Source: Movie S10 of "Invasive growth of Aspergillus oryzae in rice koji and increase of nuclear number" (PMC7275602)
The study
The authors image the filamentous fungus Aspergillus oryzae, used to make rice koji for sake. They examine how its hyphae grow in steamed rice and, separately, how nuclei are distributed in its hyphae at different culture ages.

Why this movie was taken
It is part of the analysis of nuclear distribution and division in the tip compartment (the hyphal cell from the tip to the first septum). It shows a hypha from a 1-day culture; a companion movie shows a 3-day culture. The strain (RIB40UtH2BG) expresses histone H2B fused to GFP, so green marks nuclei. Single panel, fluorescence time-lapse, 100 frames. The printed clock runs from 0000 to 01:40, read here as hours:minutes (about 1 min per frame); the paper does not state the interval for this movie. The culture was probably on minimal medium rather than rice, but this is not stated for this movie. Scale bar 20 µm.

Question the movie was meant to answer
How do the nuclei in the tip compartment behave over time, and how is the timing of any divisions related between nuclei?

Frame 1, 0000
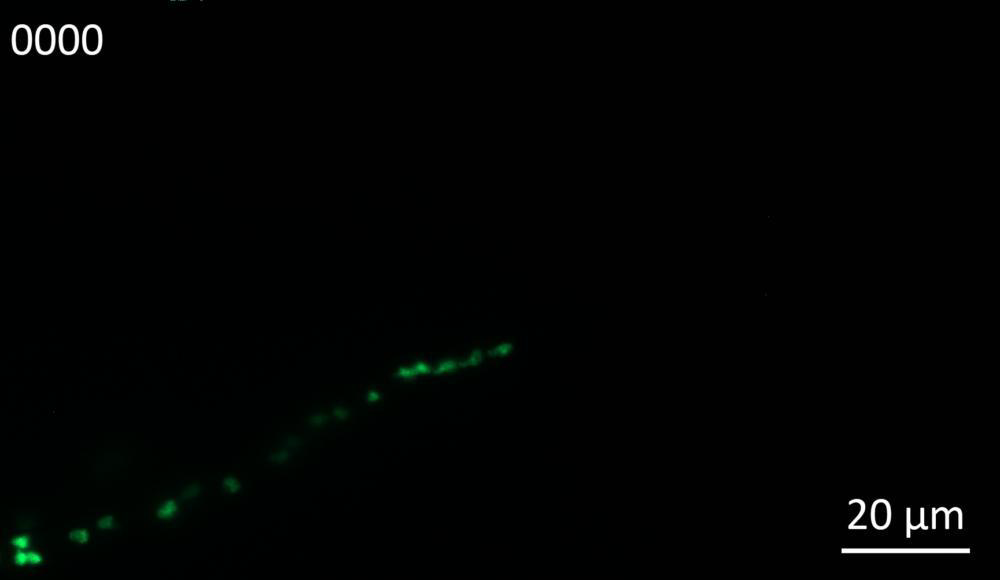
This hypha of *Aspergillus oryzae* is a multinucleate tube that grows only at its tip, where secretory vesicles deliver new membrane and wall material. Many nuclei share the cytoplasm of the tip compartment, back to the first septum. In related aspergilli, microtubules and dynein carry nuclei forward behind the advancing apex, and mitosis keeps their number in step with the growing volume. Because those nuclei share cytoplasm, cell-cycle regulators could spread between them and make them divide together, in a wave, or independently; the movie can tell these apart. H2B-GFP marks chromatin, so it should show condensation and separation of daughters, but not the wall, the septa or the exact apex.

At the start, roughly fifteen nuclei lie in single file over about 80 µm. The leading group, about five nuclei, is crowded into some 18 µm, and several are drawn out along the hyphal axis, probably by forces pulling them through the cytoplasm. Those behind are rounder and more widely spaced, some in twos that could be recent sisters or just neighbours; the faint ones are probably out of focus. No clear mitotic figure is visible, so most nuclei are probably in interphase. The brighter cluster at the rear may belong to another compartment.

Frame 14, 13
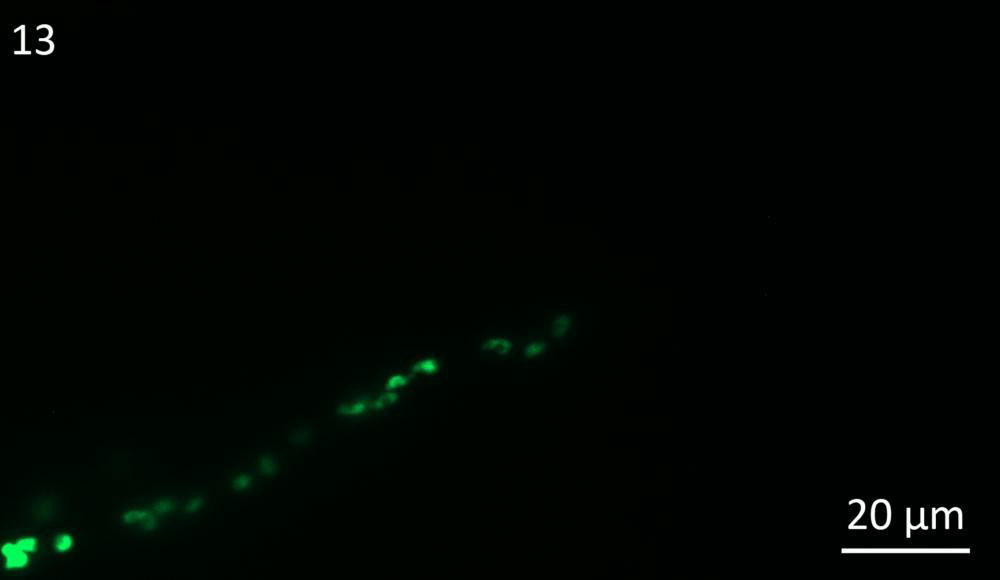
The hypha keeps carrying its front nuclei forward, and each nucleus moves somewhat independently. The foremost position advances about 9 µm in 13 minutes (roughly 0.7 µm/min), but in two bursts, at 0-2 and 8-11 min, with a stall of about six minutes between. Dynein on microtubules probably hauls these nuclei to keep pace with the growing apex, although the apex itself is not visible, and such stop-and-go fits intermittent pulling. The crowded front group has broken up: first two, then three nuclei pull ahead, leaving a gap of about 11 µm, while those behind have moved much less. Two nuclei now lie abreast, so the file is not strictly single.

Chromatin shapes change within minutes between compact, stretched and crescent or ring-like forms. The dark hollows are probably nucleoli, which exclude H2B, and the stretching fits nuclei being pulled. A faint thread briefly links two nuclei, but their number stays near fifteen, so there is no clear division yet.

The rear cluster and its bright neighbour stay put as the nuclei ahead move off, consistent with, but not proof of, a septum between them.

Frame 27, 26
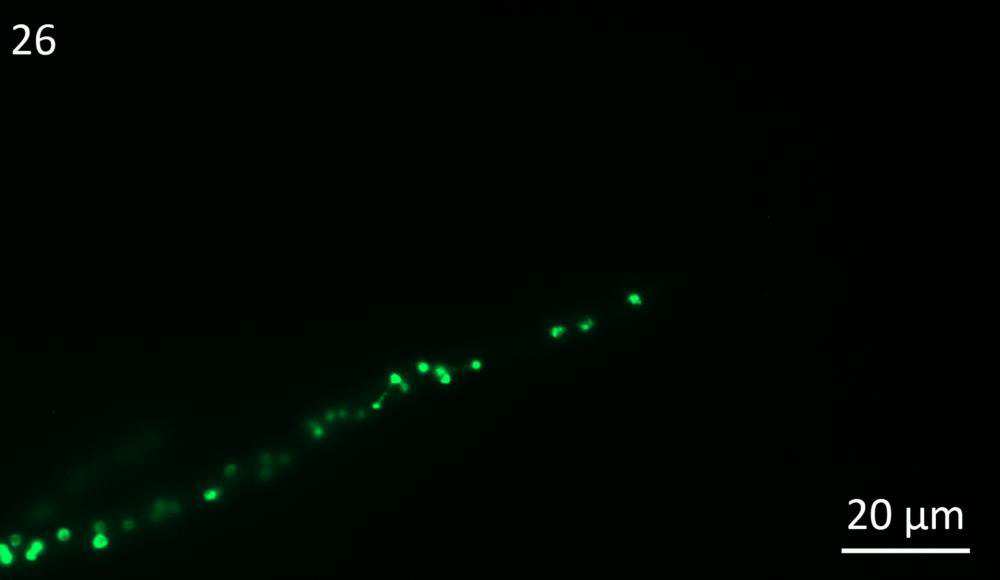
The tip compartment has entered mitosis, and the timing looks like a wave travelling from the rear toward the tip. Near the rear, chromatin becomes compact by 20-21 min and the first drawn-out anaphase figures appear at 22. Small pairs spread into the middle by 24. By 26 the group behind the front three has resolved into small, dense bodies, two of them joined by a thin chromatin thread, as expected in late anaphase. About 22-25 nuclei now lie ahead of the rear cluster, against roughly fifteen before. The front three are still single, but have turned from dim crescents into compact, bright dots, probably condensing. A mitotic activator spreading through shared cytoplasm could explain this order. The large bright mass at 20-24 min was probably several overlapping nuclei, not a fusion.

Just before this, the leading place changes hands. The former leader hardly moves, while a crescent-shaped follower overlaps it at 17-19 min, slides past and takes the lead, covering about 15 µm between 16 and 22 min before nearly stopping. Nuclei are therefore moved individually. In *A. oryzae*, cytoplasmic microtubules disappear for a short time around spindle formation (PMC11178776), which could explain the halt, although the front also stalled for minutes before mitosis.

The rear cluster has also broken up, weakening the earlier hint of a septum there.

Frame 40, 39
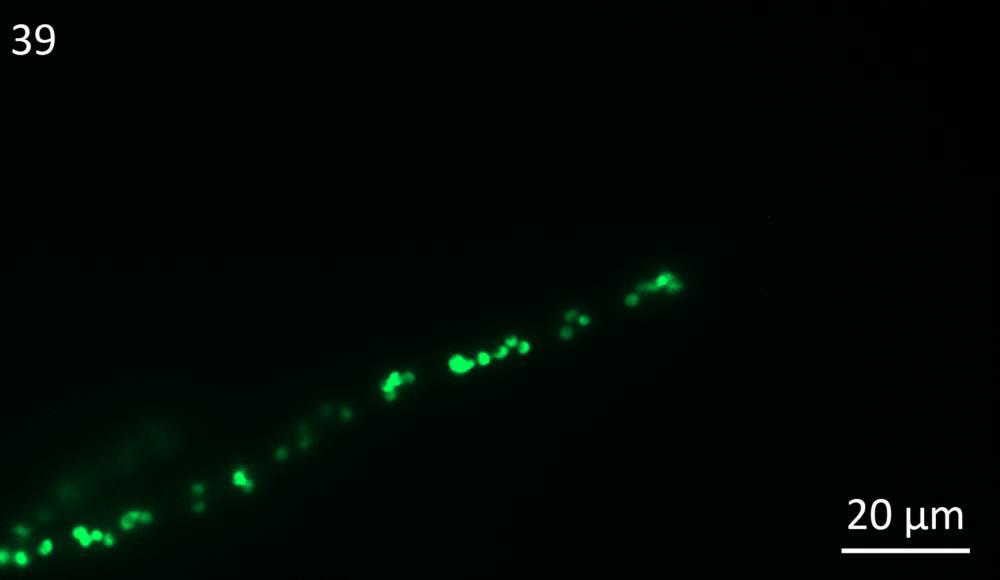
The mitotic wave reaches the tip, and the compartment then returns to interphase. By 28 min the leading nucleus has become a close pair, and about six bodies lie where the front three were, so these divide last, some 5-6 minutes after the first anaphase figures near the rear. Over roughly 80 µm, that is a wave moving at about 13 µm/min, which supports a signal sweeping through shared cytoplasm rather than independent divisions.

From about 30 min the daughters turn from dense dots into rounder bodies, many with dark hollows, as expected if chromatin decondenses and nucleoli re-form. Roughly 30 nuclei now occupy this stretch, about twice the starting number, and no second mitosis is evident.

Daughters first spread into the gap behind the front, forming a fairly even file by 35 min. They then regroup into clumps with gaps between, five or so bunching at the front. The foremost nucleus gains about 7 µm, more than half by 28 min, and barely moves after 35 min while others catch up. Re-formed microtubules with dynein could drive this regrouping; cytoplasmic flow could contribute.

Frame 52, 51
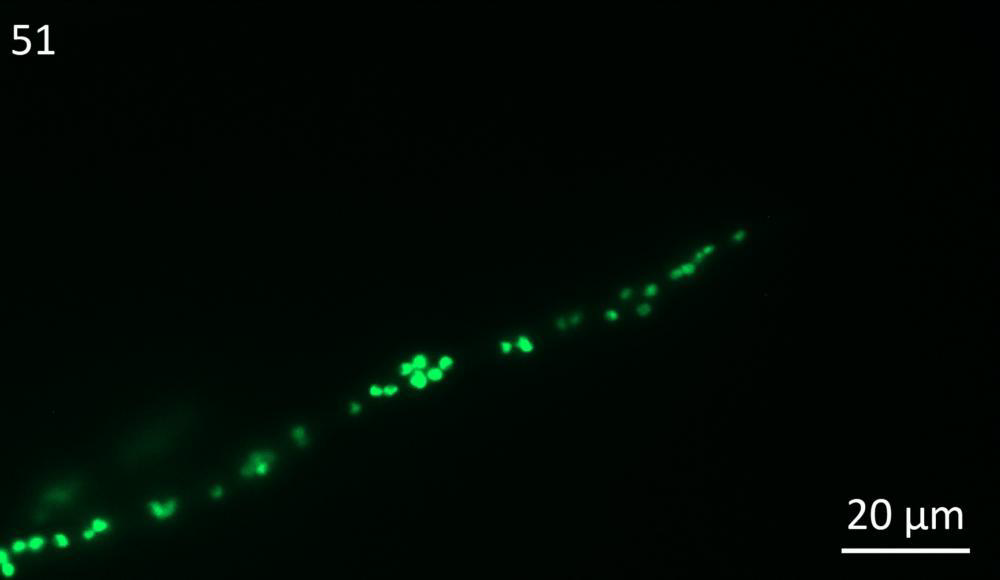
The compartment stays in interphase and resumes moving its nuclei forward, now with about twice as many. After its near-halt, the foremost nucleus advances about 12 µm in 12 minutes (roughly 1 µm/min). It goes in steps: about 5 µm by 43 min, little until 47, then almost 6 µm by 49. This stop-and-go suggests intermittent pulling, probably by dynein on microtubules, rather than smooth carriage by cytoplasm alone, although pulses of flow could look similar.

The bunch at the front pays out into a looser file, its leading members small and drawn out along the axis as they were before mitosis. About 20 µm or more farther back, nuclei behave differently: groups merge, stretch out and regroup into a clump of about six that gains little ground. Forces on individual nuclei therefore differ, even though their divisions were coordinated.

The nuclear count does not double again and no new wave of condensed pairs appears. Briefly touching nuclei look like encounters, and a hollow, ring-like nucleus at 47 min fits a re-formed nucleolus.

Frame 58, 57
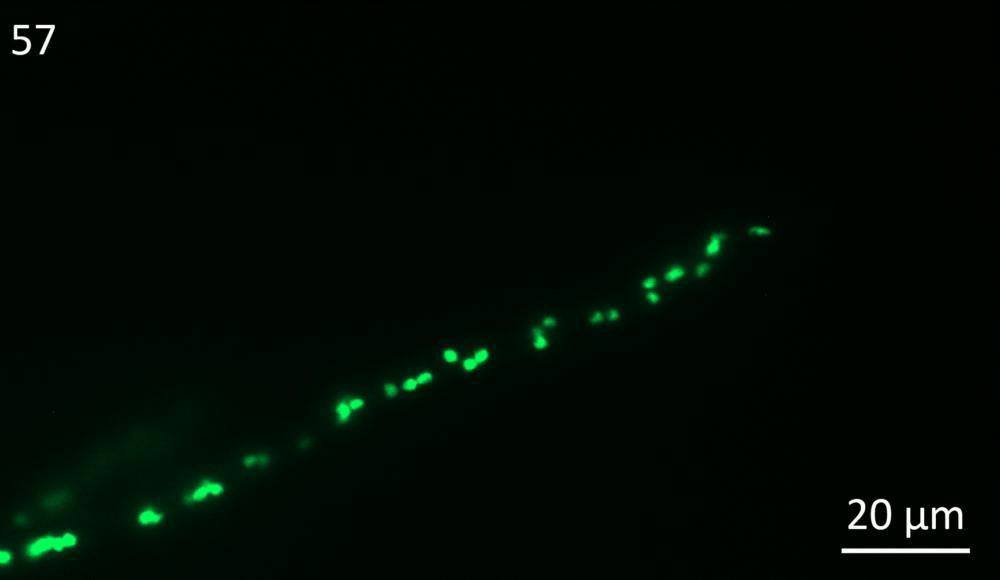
The compartment stays in interphase and redistributes its nuclei. The clump of about six in the middle opens from 52-53 min into pairs and then a string; its leading members seem to advance several micrometres while others trail, leaving small groups by 57. Clumping in this hypha is therefore reversible, as expected if nuclei are pulled individually, probably by motors on microtubules.

The foremost nucleus gains only about 3.5 µm (roughly 0.6 µm/min), stalling until 53 and then moving in two short steps, which supports intermittent pulling. It ends thin and drawn out, while those just behind barely advance and some lie abreast.

Farther back, nuclei shuffle without net advance, and some probably slip rearward. Several dim ones there gather into brighter, dense clumps between 56 and 57. A similar mass preceded the first mitosis, so this could be early condensation, but overlap or a focus change is equally possible. The count stays near 30-35, with no clear dividing pairs.

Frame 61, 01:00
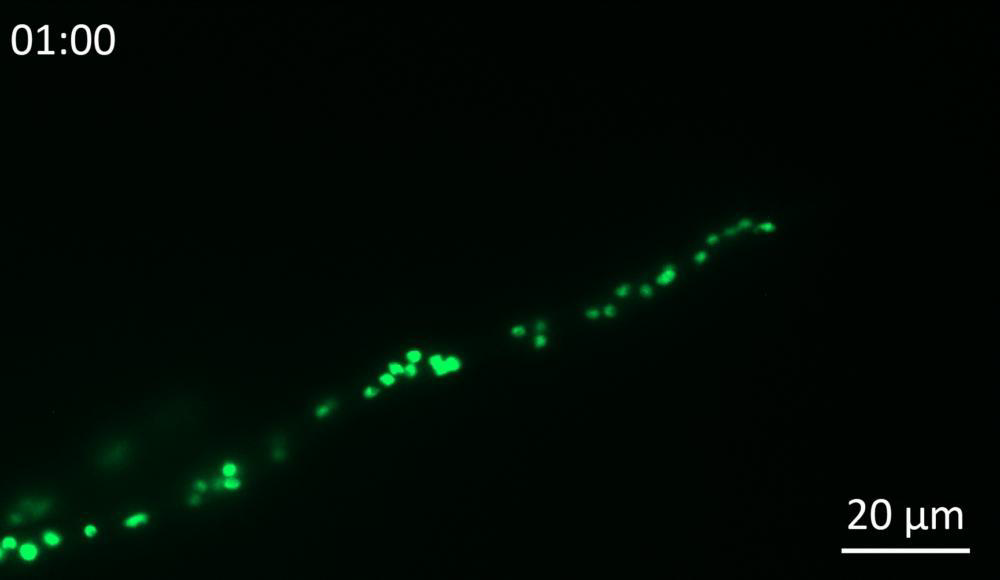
The compartment keeps its front nuclei tightly behind the apex while the middle group slips backward, so forces on its nuclei act in both directions. The foremost nucleus gains only about 1 µm, but those just behind unstack from an overlapping body and by 59 min form a close file of small, dim nuclei. Being faint and never obviously condensed, they are probably separating neighbours rather than new daughters.

In the middle, a trio retreats about 4-5 µm, mostly after 58 min, and meets nuclei coming up from behind, forming a cluster of about eight. Opposing motor pulls on microtubules could explain this, although local cytoplasmic flow remains possible.

The dense clumps farther back come apart into round bodies, some bright and others dim, without clear sister pairs or doubling. That weakens the earlier suggestion of condensation and favours overlap. The brightness of the middle nuclei is also poor evidence of approaching mitosis, because the same stretch of hypha has looked bright since before the wave while different nuclei passed through it, probably because it lies in better focus.

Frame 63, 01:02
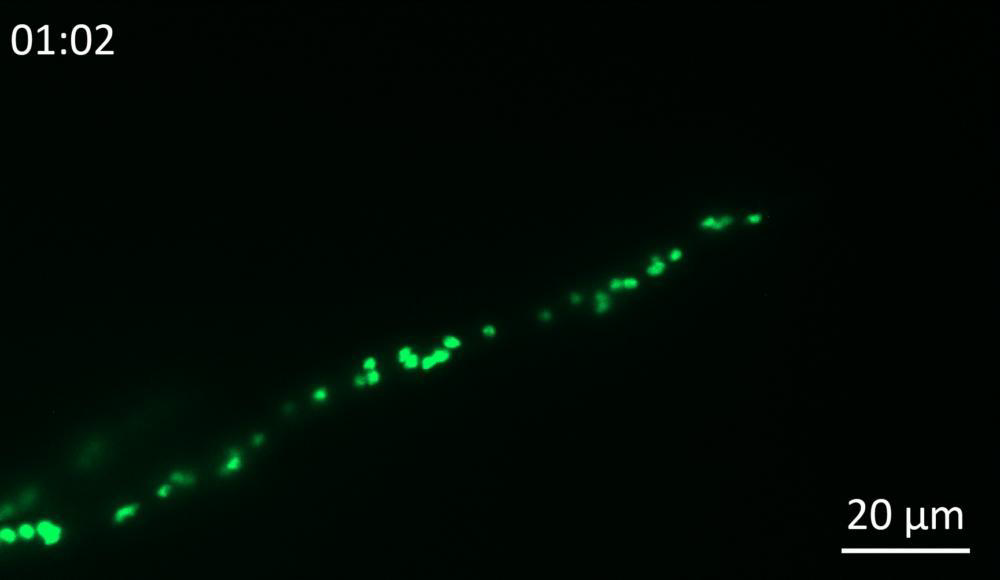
The compartment remains in interphase and keeps reshuffling its nuclei, with no new division. The middle cluster shows this best: it holds about eight bright nuclei at both ends of the interval, packed together at 01:01 and opened into a trio and twos by 01:02. With no gain in number, the twos look like regrouped neighbours rather than sisters, which again argues against reading bright, compact nuclei as mitotic.

The foremost nucleus lies about 2.5 µm farther back, but the file has also shifted sideways, by about 2 µm, which individual transport along the hypha cannot do. Much of this retreat is therefore probably displacement of the whole hypha or stage drift. The file held its line until about 57 min, so this shift does not account for the larger tip advances before then.

Relative spacing still changes. The nuclei just behind the leader bunch into one elongated body, opening a gap of about 5-6 µm to those following. Farther back, stacked nuclei spread into a looser file. These uneven movements fit intermittent motor pulling, although local flow could add to them.

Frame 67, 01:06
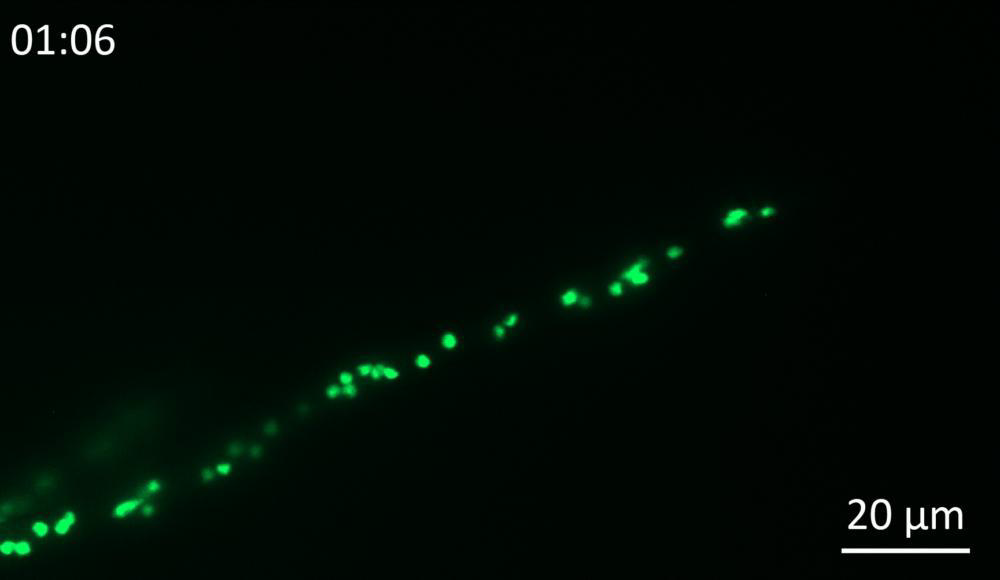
The compartment stays in interphase, and its nuclei keep meeting and parting without multiplying. In the middle, two bright nuclei come together, appear as one body at 01:04, then separate again while advancing about 4 µm in three minutes. Those left behind pack into a few dense bodies at 01:04, open into a file by 01:05, and by 01:06 form a clump of about six with two nuclei ahead of it. About ten nuclei occupy this stretch at both ends of the interval, so these encounters are neither fusions nor divisions.

Nearer the tip, three dim, separate nuclei become one bright body and a dim companion within a minute, probably by overlap or moving into focus; a dense mass near the rear also resolves into smaller nuclei.

The foremost nucleus regains about 2 µm, with its followers close behind, though whole-hypha displacement could contribute. The independent movements still fit motor pulling. About 40 minutes after the mitotic wave, no second one is visible.

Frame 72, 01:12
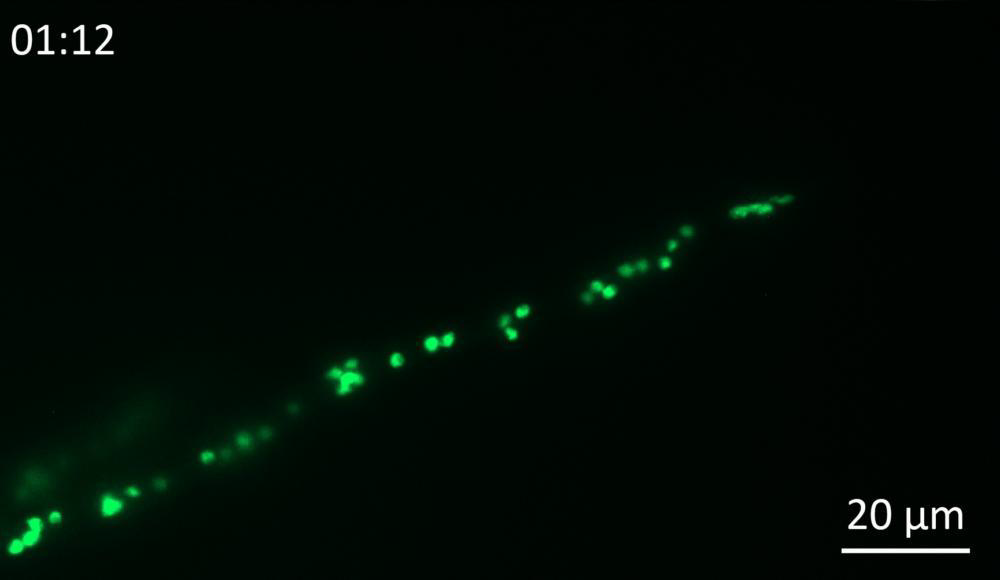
The compartment remains in interphase and keeps reordering its nuclei, with no second mitosis some 45-50 minutes after the wave. At the front, the former leader stays almost in place while a thin nucleus appears alongside it, slides past after 01:10 and ends about 3 µm ahead, drawn out along the axis. This repeats the overtaking seen at the front just before mitosis. Passing a neighbour in the same tube fits individual motor pulling better than passive carriage in a shared flow.

Traffic also runs backward. One nucleus drops out of the group nearer the tip and retreats about 7 µm, roughly 4 µm of it in the last minute, joining two others to form a trio. Farther back, two separate nuclei meet by 01:07 and stay paired, turning from across the hypha to along it, while those behind repack into a dense clump. These new groups thus arise by encounter, not division.

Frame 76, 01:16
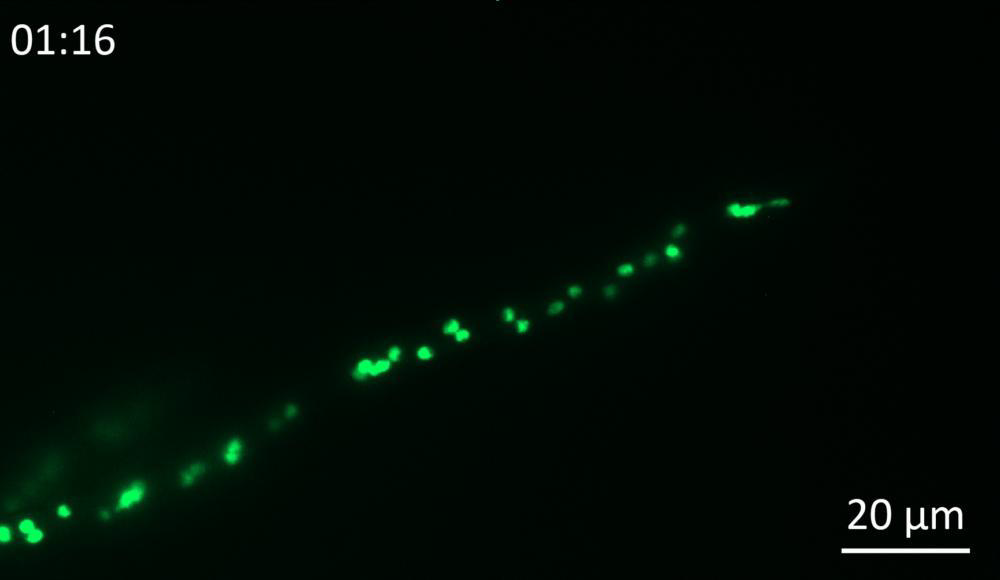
The compartment stays in interphase, and its nuclei move in opposite directions along the same tube. In the middle, the clump opens into a string by 01:13, advances about 4 µm, mostly after 01:14, and regroups, leaving a gap of roughly 8-10 µm behind it. Meanwhile the trio nearer the tip loosens, and its rearmost members slip back about 5 µm, mostly between 01:13 and 01:15. These movements close the gap between the two groups; one-way flow or stage drift cannot explain both, so opposing motor pulls remain the likeliest cause.

The twos are temporary. A pair in the middle comes apart by 01:15, and over the next minute a neighbouring pair also appears to split, its members joining different single nuclei. The number there stays at about five, so these are probably partner exchanges rather than sister separations.

At the front, the leading nucleus stays thin and makes no net advance while the two behind it separate and rejoin. About 50 minutes after the first wave, no second one is visible.

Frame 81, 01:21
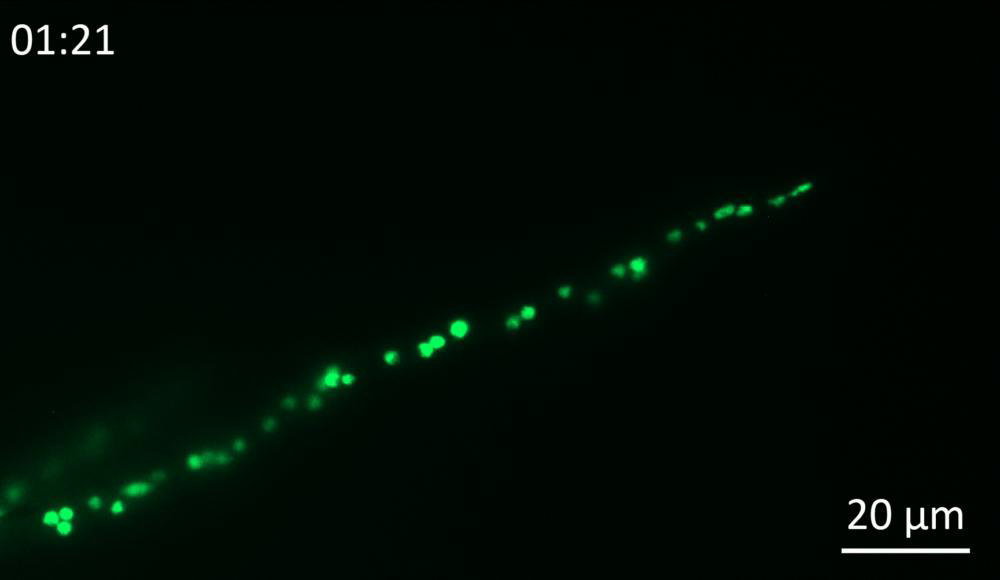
The compartment, still in interphase, evens out its nuclear spacing by moving nuclei in from both sides of gaps. In the middle, the clump slips back about 6-7 µm, mostly after 01:17, while dim nuclei from the dispersing group behind it come forward about 4 µm after 01:18. Together they close a gap of roughly 12 µm to a few micrometres. Converging traffic again fits opposing pulls on individual nuclei, though motors are not visible here.

At the front, one nucleus leaves the pair by 01:17 and trails the leader, which barely moves until 01:19 and then advances about 3 µm in two minutes. Other nuclei string out into the gap behind, leaving a nearly continuous file.

Ahead of the middle clump, a two-lobed body at 01:19 becomes one large, bright, round body by 01:20. This is probably two nuclei stacked along the line of sight; fusion or condensation cannot be excluded. About 55-60 minutes after the first wave began, no second is visible; the slightly higher visible count probably reflects unpacking and nuclei entering from the rear.

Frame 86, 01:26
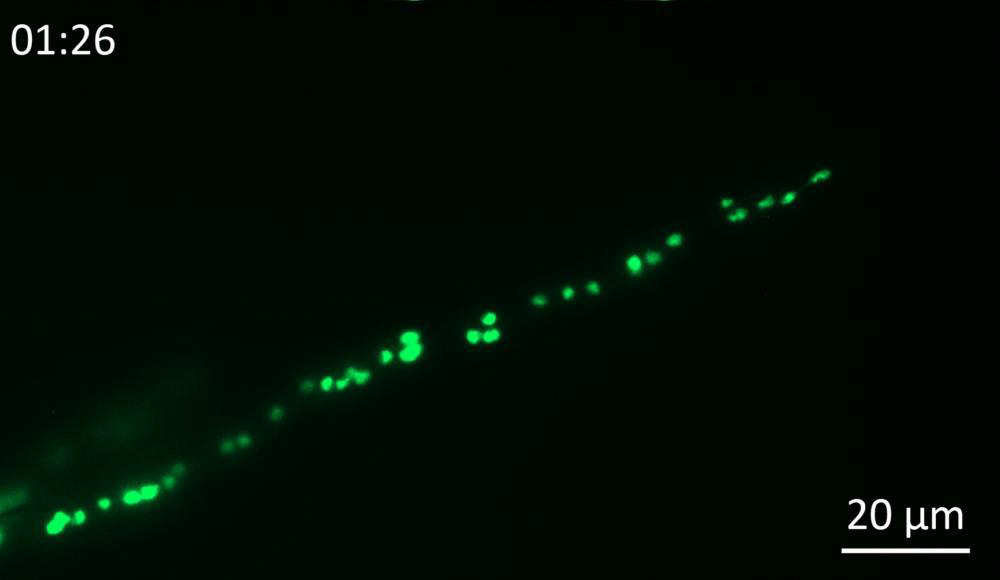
The compartment remains in interphase and keeps sorting its nuclei into short-lived groups. The large, round body ahead of the middle clump opens by 01:22 into two normal-sized nuclei lying across the hypha. As it had looked two-lobed at 01:19, this supports stacking over fusion or condensation.

The middle nuclei then spread into a string and, after 01:24, divide into two groups: a trio and a denser cluster, about 10 µm apart by 01:26. The five bright bodies at 01:23 become about seven, but one nucleus probably slipped back from the dim file ahead and another came up from behind, so exchange explains the gain without division.

The foremost nucleus advances about 3 µm, mostly before 01:23, then nearly stalls. It and its close followers stay together as a gap of about 10 µm opens behind them. Intermittent motor pulling remains likeliest. Dense bodies farther back also unpack into files. About an hour after the first wave, no second is visible.

